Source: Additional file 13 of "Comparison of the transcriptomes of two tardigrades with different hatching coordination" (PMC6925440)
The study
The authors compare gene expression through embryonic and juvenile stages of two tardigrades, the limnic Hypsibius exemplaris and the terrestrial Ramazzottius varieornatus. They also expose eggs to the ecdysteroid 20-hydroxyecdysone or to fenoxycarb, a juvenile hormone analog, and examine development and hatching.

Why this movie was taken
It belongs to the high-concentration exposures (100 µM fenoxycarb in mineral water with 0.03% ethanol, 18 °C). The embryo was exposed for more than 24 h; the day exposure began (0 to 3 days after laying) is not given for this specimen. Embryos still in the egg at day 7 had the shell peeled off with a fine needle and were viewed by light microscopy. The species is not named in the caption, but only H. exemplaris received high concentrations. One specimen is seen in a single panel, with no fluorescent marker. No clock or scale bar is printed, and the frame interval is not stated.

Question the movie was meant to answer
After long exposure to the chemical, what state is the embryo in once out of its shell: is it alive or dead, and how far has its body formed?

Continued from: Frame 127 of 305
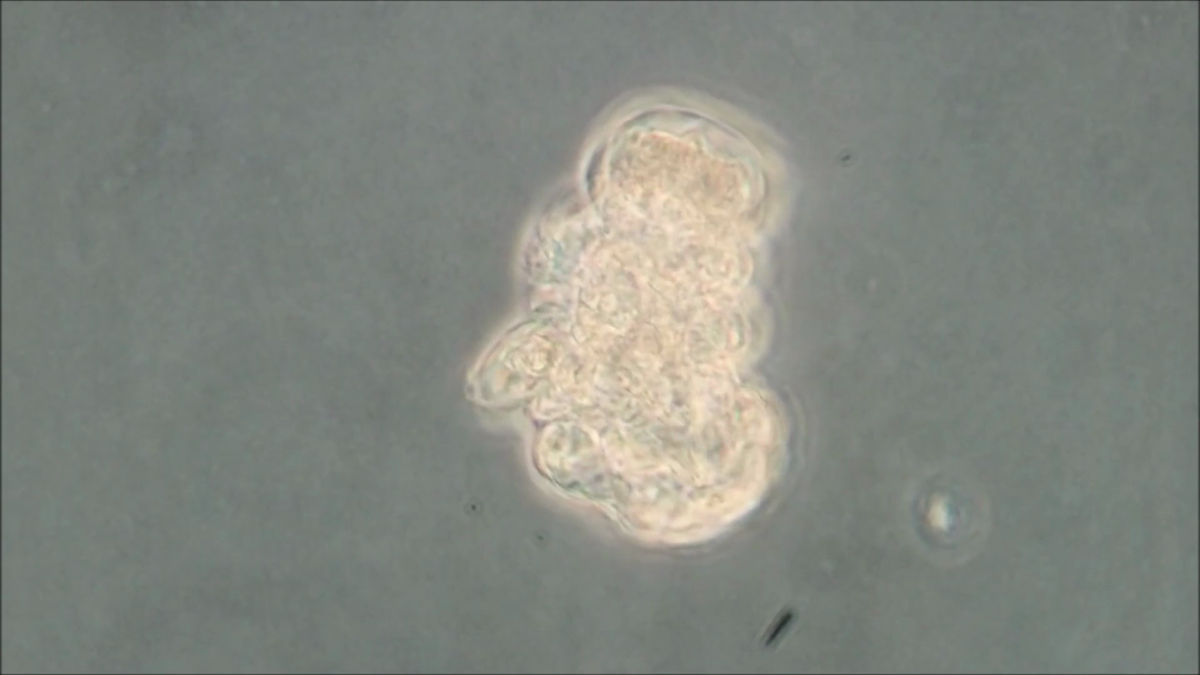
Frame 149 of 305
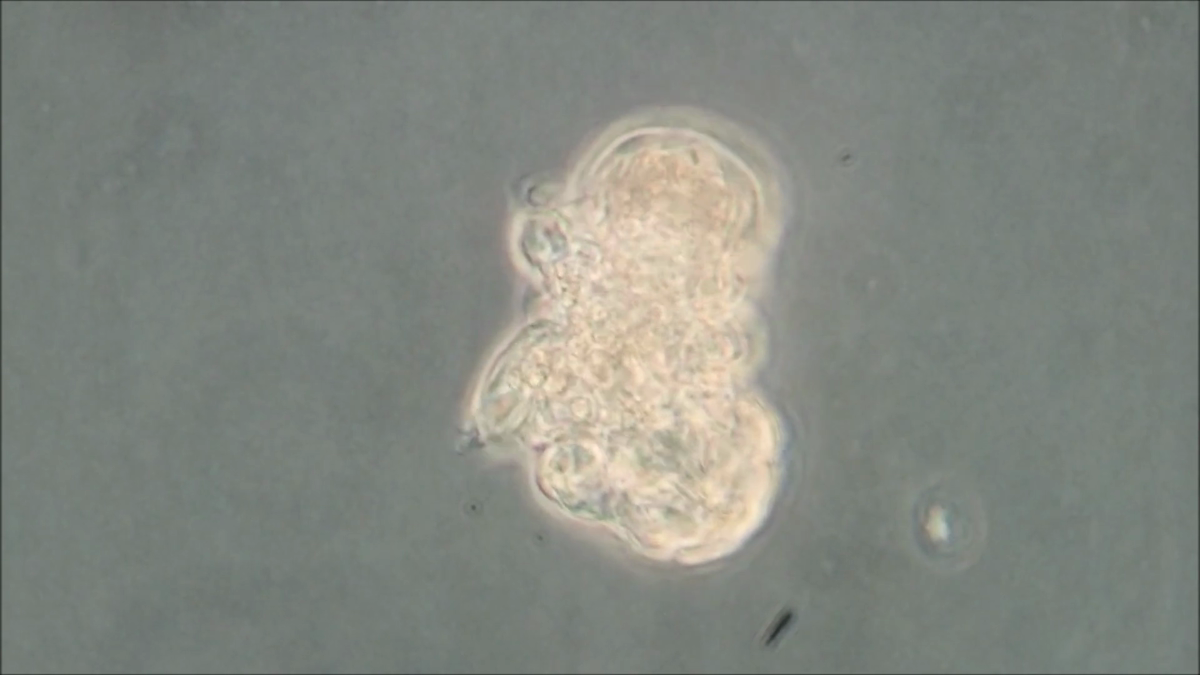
The embryo works two neighbouring legs on different schedules, which again points to separately controlled leg muscles. The leg nearest the rounded end pushes its hooked claws out first and quickly, then swings them toward that end. It largely holds that angle before the claws draw closer to the flank and blur. The middle leg meanwhile bends the opposite way. Its claws emerge later, partly fold back, and project again, so the earlier loss of claws was temporary. The lobe behind it stays tucked.

Rounded bodies become clearer at the middle leg's base and along the flank. They may be storage cells, which in tardigrades float in the body cavity and shift as the animal moves, though a change of focus could also reveal them. At the rounded end, tissue lies closer to the transparent cuticle again, so the wider gap was reversible, or partly an effect of roll and focus, rather than steady separation. A darker patch inside the opposite end is not recognisable as a feeding apparatus.

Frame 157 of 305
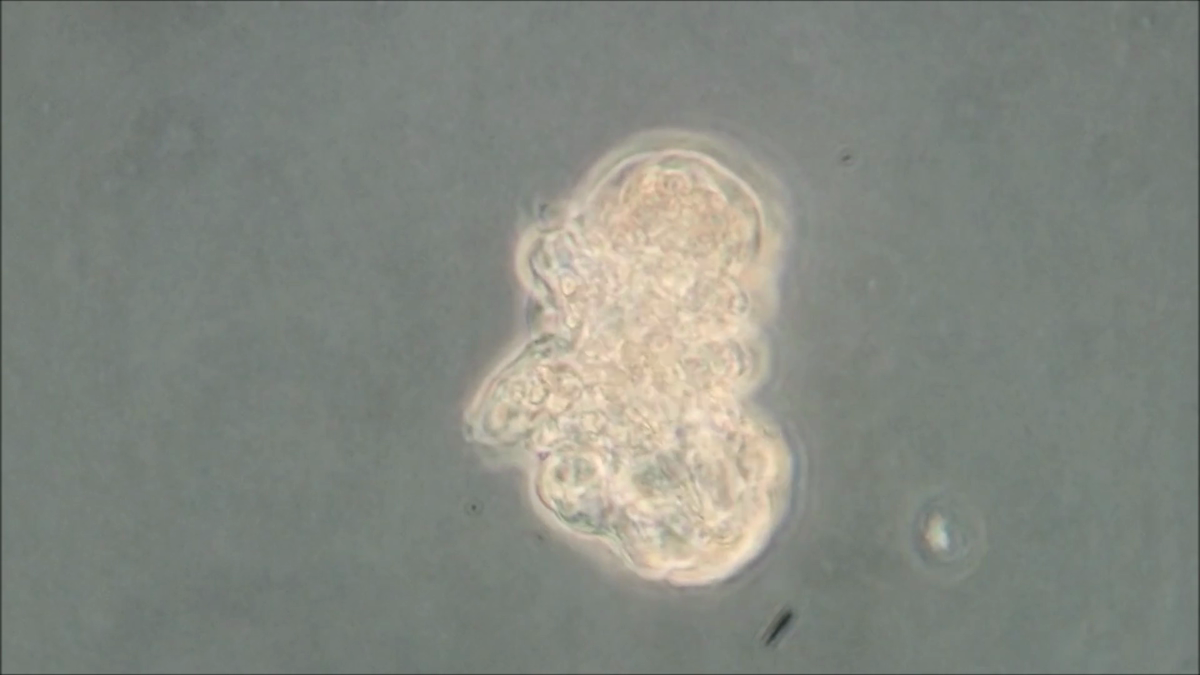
The embryo draws in the middle leg's claws again while the leg itself stays extended, repeating the earlier pattern. The claw points fade first, leaving a blunt tip by the middle of the interval, probably through local muscle pull or a tilt out of focus. The trunk then shifts away from its rounded end by more than the free particle does, while the leg tip lags, so the leg swings slightly toward that end relative to the body. The notch ahead of it also deepens. The leg nearest the rounded end brings its blurred claws closer to the flank, and the tucked lobe behind the middle leg barely changes.

Rounded lobes become clearer along the opposite flank. They may be that side's legs held in, exposed by a slight trunk roll, though a focus change could do the same. The dark patch and converging lines at the opposite end persist, but still do not resolve into a mouth tube or stylets.

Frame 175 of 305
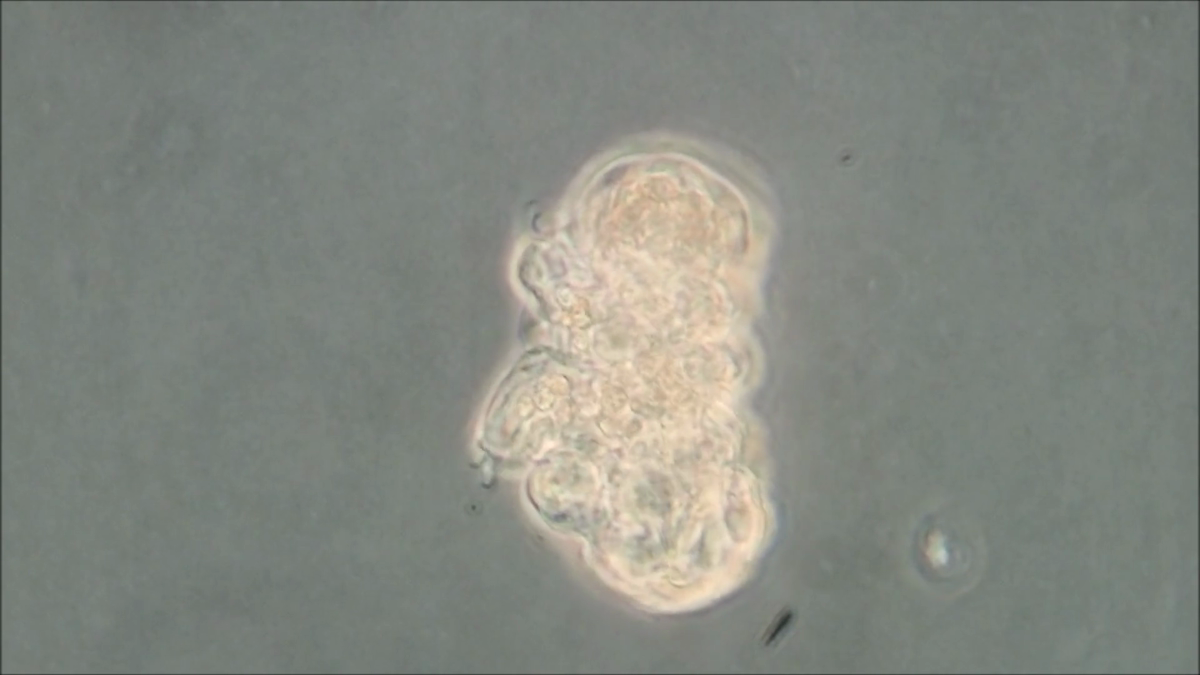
The embryo lengthens and straightens its trunk while pushing the middle leg's claws back out. Its opposite end extends further than the free particle drifts, while the rounded end lags behind it, so the body stretches by roughly a twentieth. The opposite end also narrows and loses its sideways bulge. Relaxing longitudinal muscles probably let pressurised body fluid restore length, although some roll could contribute.

The middle leg swings its tip away from the rounded end, reversing its last swing. Its claws emerge about midway through and end as distinct hooks beside the tucked lobe, so their earlier loss was again temporary. Rounded bodies inside this leg shift toward its base, perhaps as fluid and free storage cells move with the limb. The leg nearest the rounded end also shows a crisp claw again, by extension or refocusing.

Tissue at the rounded end again stands further from its cuticle. Oblique streaks sharpen inside the opposite end, but they could be muscle, folds or feeding structures.

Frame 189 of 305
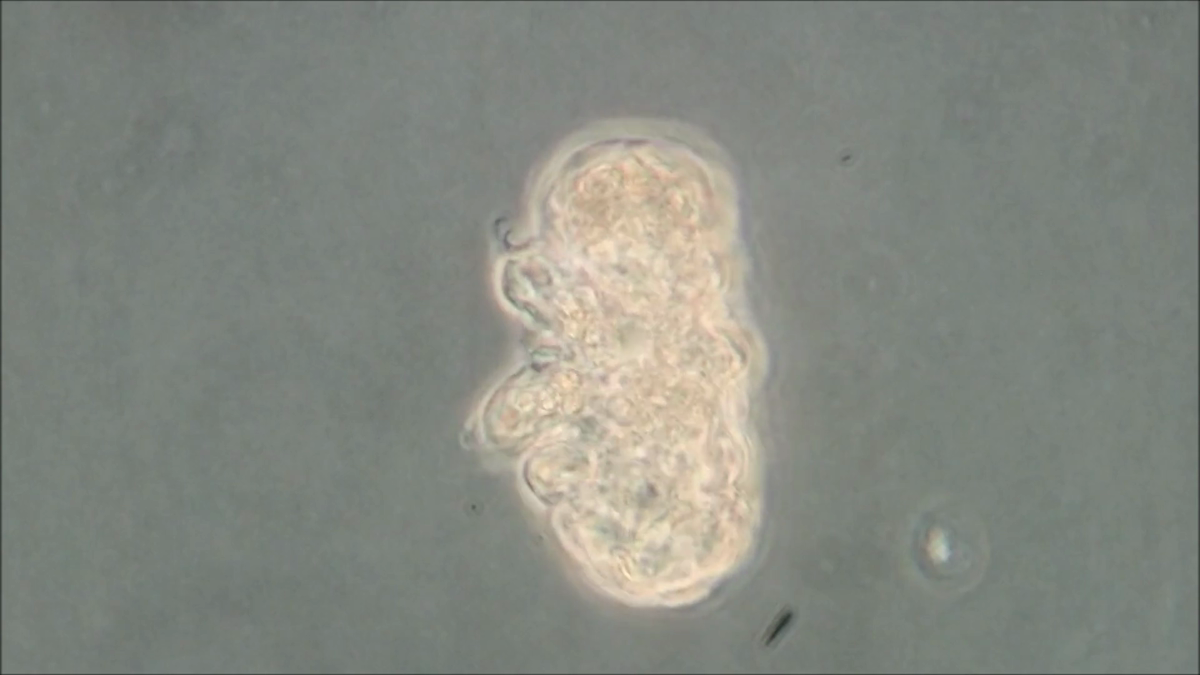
The embryo bends its rounded end toward the clawed flank and partly rolls, while neighbouring legs do opposite things. The free particle stays almost still, so the bend is the animal's own. Contraction of longitudinal muscles on that flank probably contributes, since overall length barely changes. The lobe on the opposite flank near the far end merges into a smoother outline, as a roll would produce.

The middle leg first spreads its claws and swings them outward, then quickly loses them, leaving a blunt tip with a small clear bulge. The leg itself stays out, so its tip has probably retracted inside flexible cuticle or tilted out of focus. A dark fold then sharpens at the front of its base, where bending may be creasing the cuticle. Meanwhile, the leg nearest the rounded end gradually brings its paired hooks into clear view and reaches outward.

Many of the streaks at the opposite end soften into granular tissue, but a short pair of bright, curved strands stays sharp near its body wall. These could be folds, muscle or hardened mouthparts, so a feeding apparatus there is neither shown nor ruled out.

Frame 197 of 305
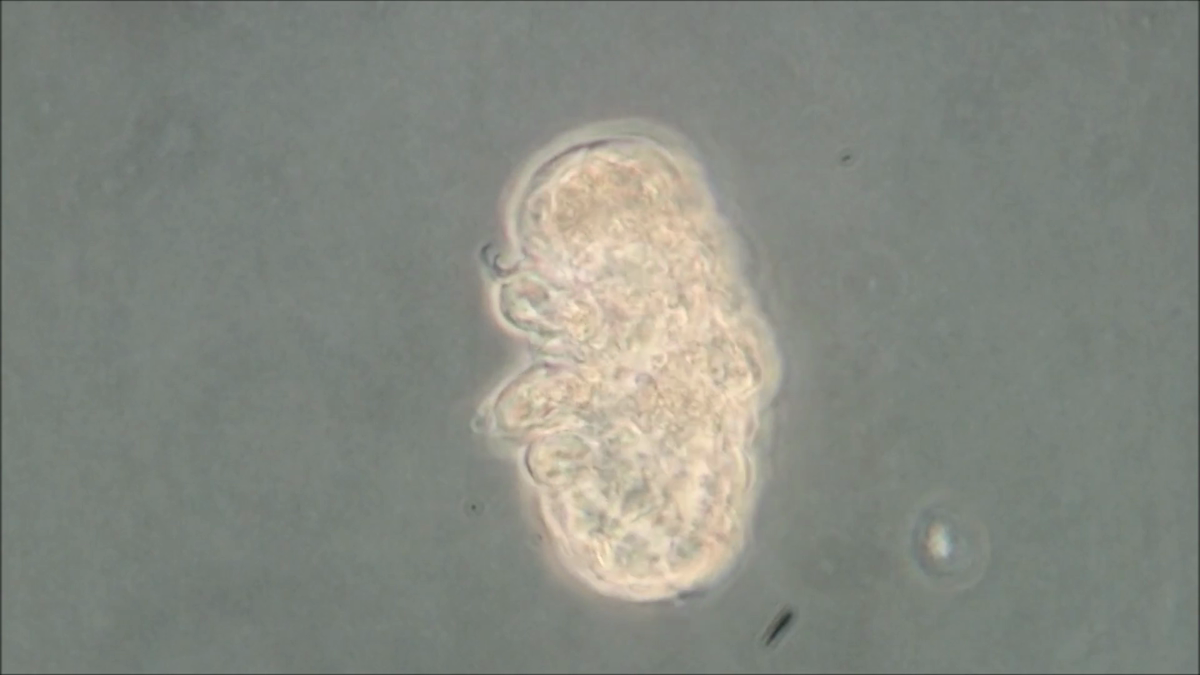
The embryo deepens its bend toward the clawed flank, probably by shortening longitudinal muscles on that side while the other side stretches. The rounded end tips over steadily, with the largest shift in the last steps, and the opposite flank bows out at mid-body. The free particle moves little. The leg nearest the rounded end is carried toward the middle leg with its paired hooks still out, narrowing the gap between them. The middle leg stays extended but blunt, and its tip draws in slightly.

At the end opposite the rounded one, small dark points emerge just outside the margin for a few frames and then pale. They are probably claws being pushed out and drawn in, either of a hind pair or of the hidden flank, so another leg is working there.

At the rounded end, tissue and transparent cuticle separate more clearly on the bending side, and a faint membrane stands off the opposite flank, fitting a body flexing inside a loose cuticle. The dark fold ahead of the middle leg fades as bending increases, so my bending-crease explanation now looks weak; tilt or focus may explain it better. A thin line appears briefly inside the trunk, possibly a muscle strand or fold, but it is no evidence of a feeding apparatus.

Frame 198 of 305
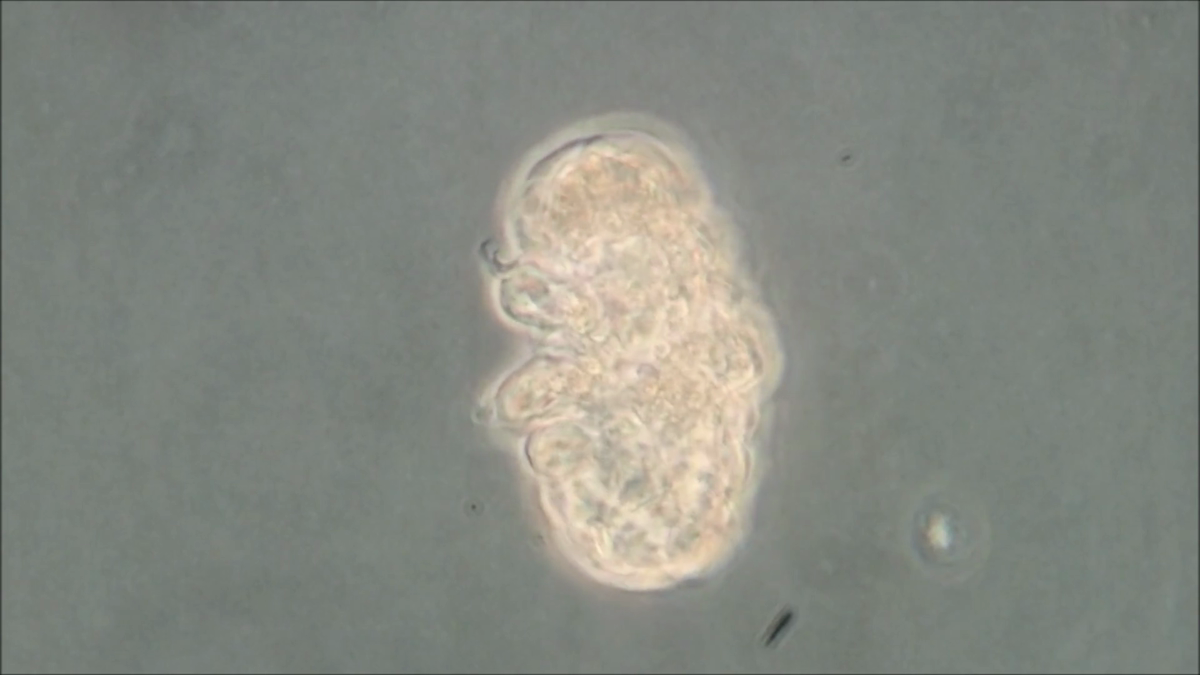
The embryo carries its bend a little further in this single frame step, probably because longitudinal muscles on the clawed flank are still shortening. The free particle and the opposite end shift together by nearly the same amount, so most of the apparent travel is flow or stage movement. The rounded end departs from this drift: it leans further toward the clawed flank and advances less than the opposite end. The leg nearest it, hooks still extended, lags too, so the gap to the middle leg narrows slightly. A small roll could add to this apparent shortening.

No leg clearly extends or retracts. The middle leg stays out with the same blunt tip, whose small bulge darkens only slightly, perhaps from claw remnants or focus. The tucked lobe behind it rides along. The rounded bodies inside the trunk keep their arrangement, and no mouth tube or stylets appear.

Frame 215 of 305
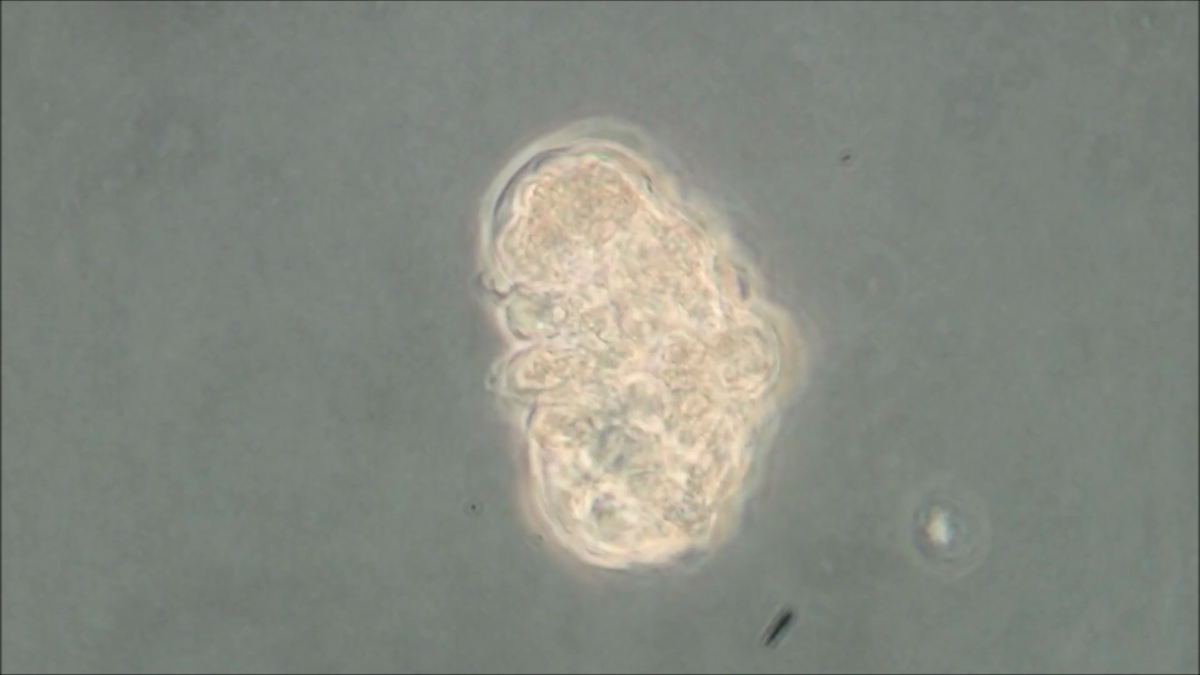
The embryo contracts more strongly, adding trunk shortening to its bend, probably as longitudinal muscles on the clawed flank keep pulling. The opposite end draws toward the rounded end by well over the free particle's drift, shortening the body by about a twentieth. The leg nearest the rounded end and the middle leg are steadily pressed together until the gap between them is only a narrow cleft. The first leg's hooks fold close to the flank and blur, the middle leg's tip draws in slightly, and the tucked lobe behind it merges into the trunk.

On the opposite flank, a rounded lobe becomes distinct and bulges outward as shortening proceeds, probably a leg base or body wall pushed out by displaced fluid, although roll may help expose it. A dark mark appears ahead of it, perhaps a cuticle fold or claw. Tissue at the rounded end retreats further from its transparent cuticle, supporting a body moving inside a loose covering. No feeding apparatus is identifiable.

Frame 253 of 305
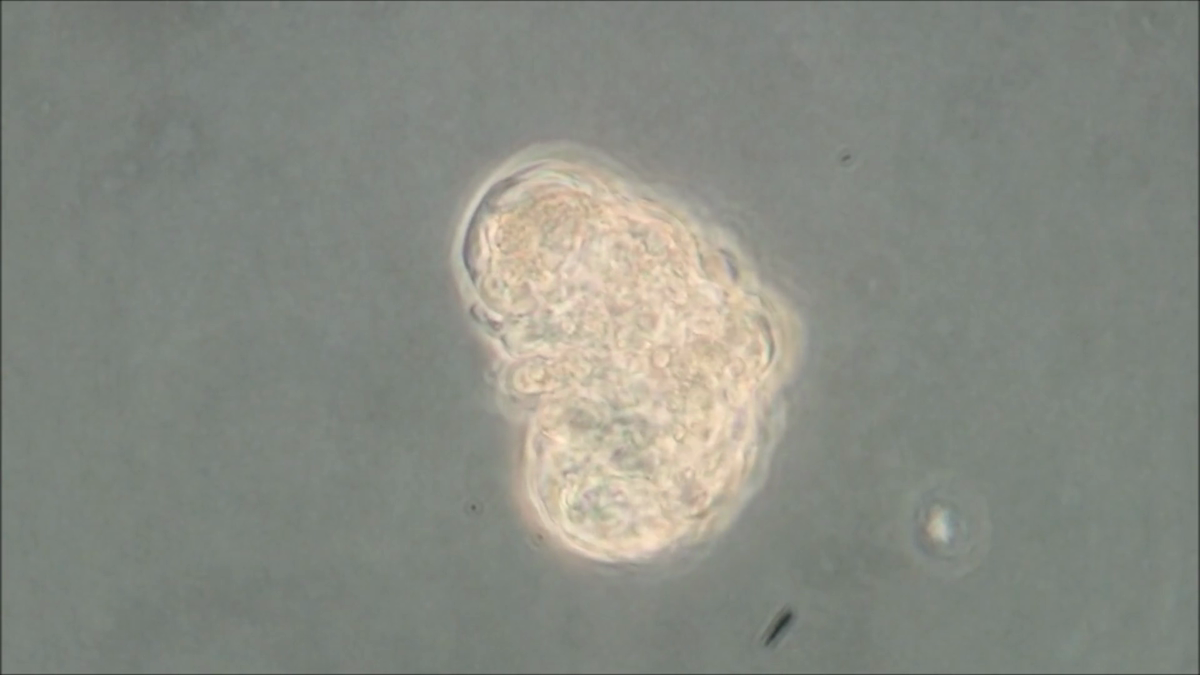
The embryo curls further toward the clawed flank while its middle leg makes one more thrust and withdrawal, so trunk and leg muscles still work together. The rounded end swings over and draws toward the nearly stationary opposite end, shortening the body by about another twentieth while the free particle stays put. Sustained longitudinal muscle contraction on the inner side probably drives this, with some roll possible. The flank folds into a deep notch, squeezing the leg nearest the rounded end into a small, crumpled lobe.

The middle leg first becomes stubby, then quickly pushes out with its claws angled away from the rounded end. Oblique lines run from it into the trunk, perhaps retractor muscles or stretched folds. The claws then fade and the leg sinks into the notch as a small oval. As the middle leg thrusts, a single dark hook also juts from the opposite end for about two frames, then pales and withdraws. It is probably a claw, so at least one more leg lies there. A backward-turned hind pair would fit and would make the rounded end the head, but a leg of the hidden flank could also reach there.

The opposite flank's lobe blends into the outer curve of the bend, so it may have been exposed partly by roll. No feeding apparatus is identifiable.

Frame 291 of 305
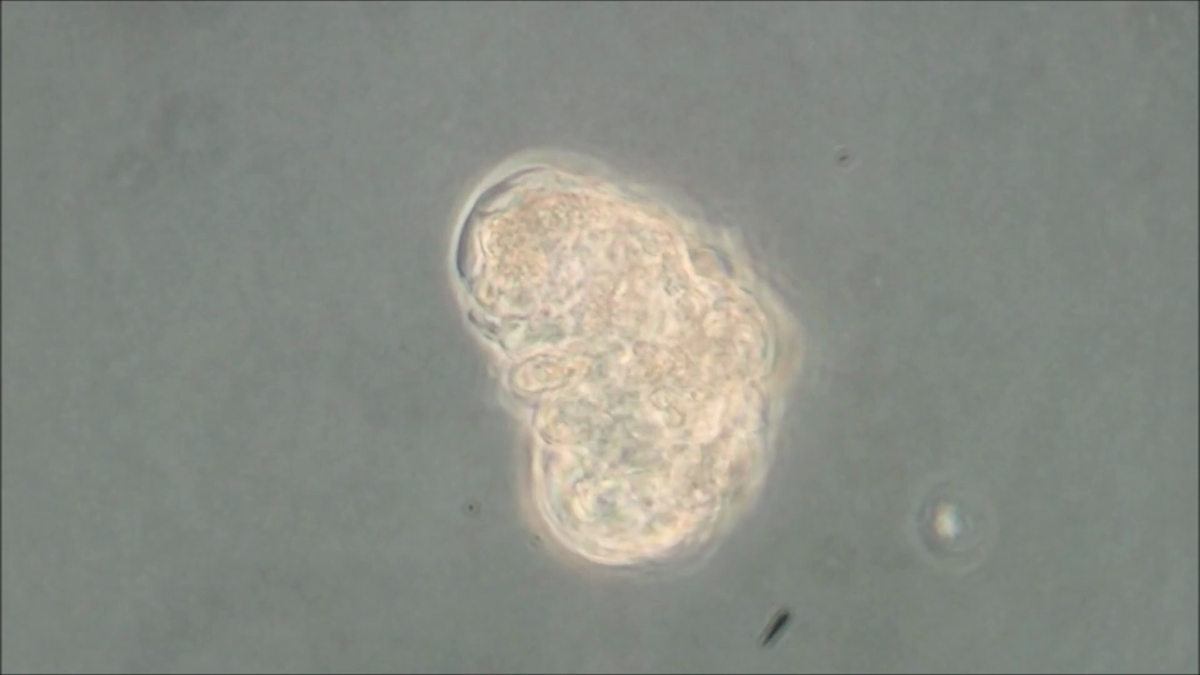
The embryo holds its curl and now works mainly on the outer, opposite flank, so it is still active rather than locked in a terminal contraction. There a rounded lobe pushes outward early in the interval and flattens again around two-thirds of the way through. A faint ragged tip, probably out-of-focus claws, then shows just behind it for a few frames before the lobe bulges once more. Body fluid displaced by the curl probably inflates this lobe, perhaps a leg base, while its retractors pull it back. The repeated bulging while the overall bend is nearly steady makes roll alone a weaker explanation than my last note suggested.

The dark hook at the end opposite the rounded one also reappears briefly, early on, and fades again. Its return at the same place fits a claw that is pushed out and drawn in, not passing debris.

In the inner notch, the withdrawn middle leg gains a clear oval outline, and a second rounded lobe appears behind it where the next leg was tucked, probably revealed by slight tilt or focus. The leg nearest the rounded end stays crumpled ahead of them. Tissue at the rounded end pulls further from its cuticle late on, again fitting a body moving within a loose covering. Granules inside the trunk rearrange, but no mouth tube or stylets appear.

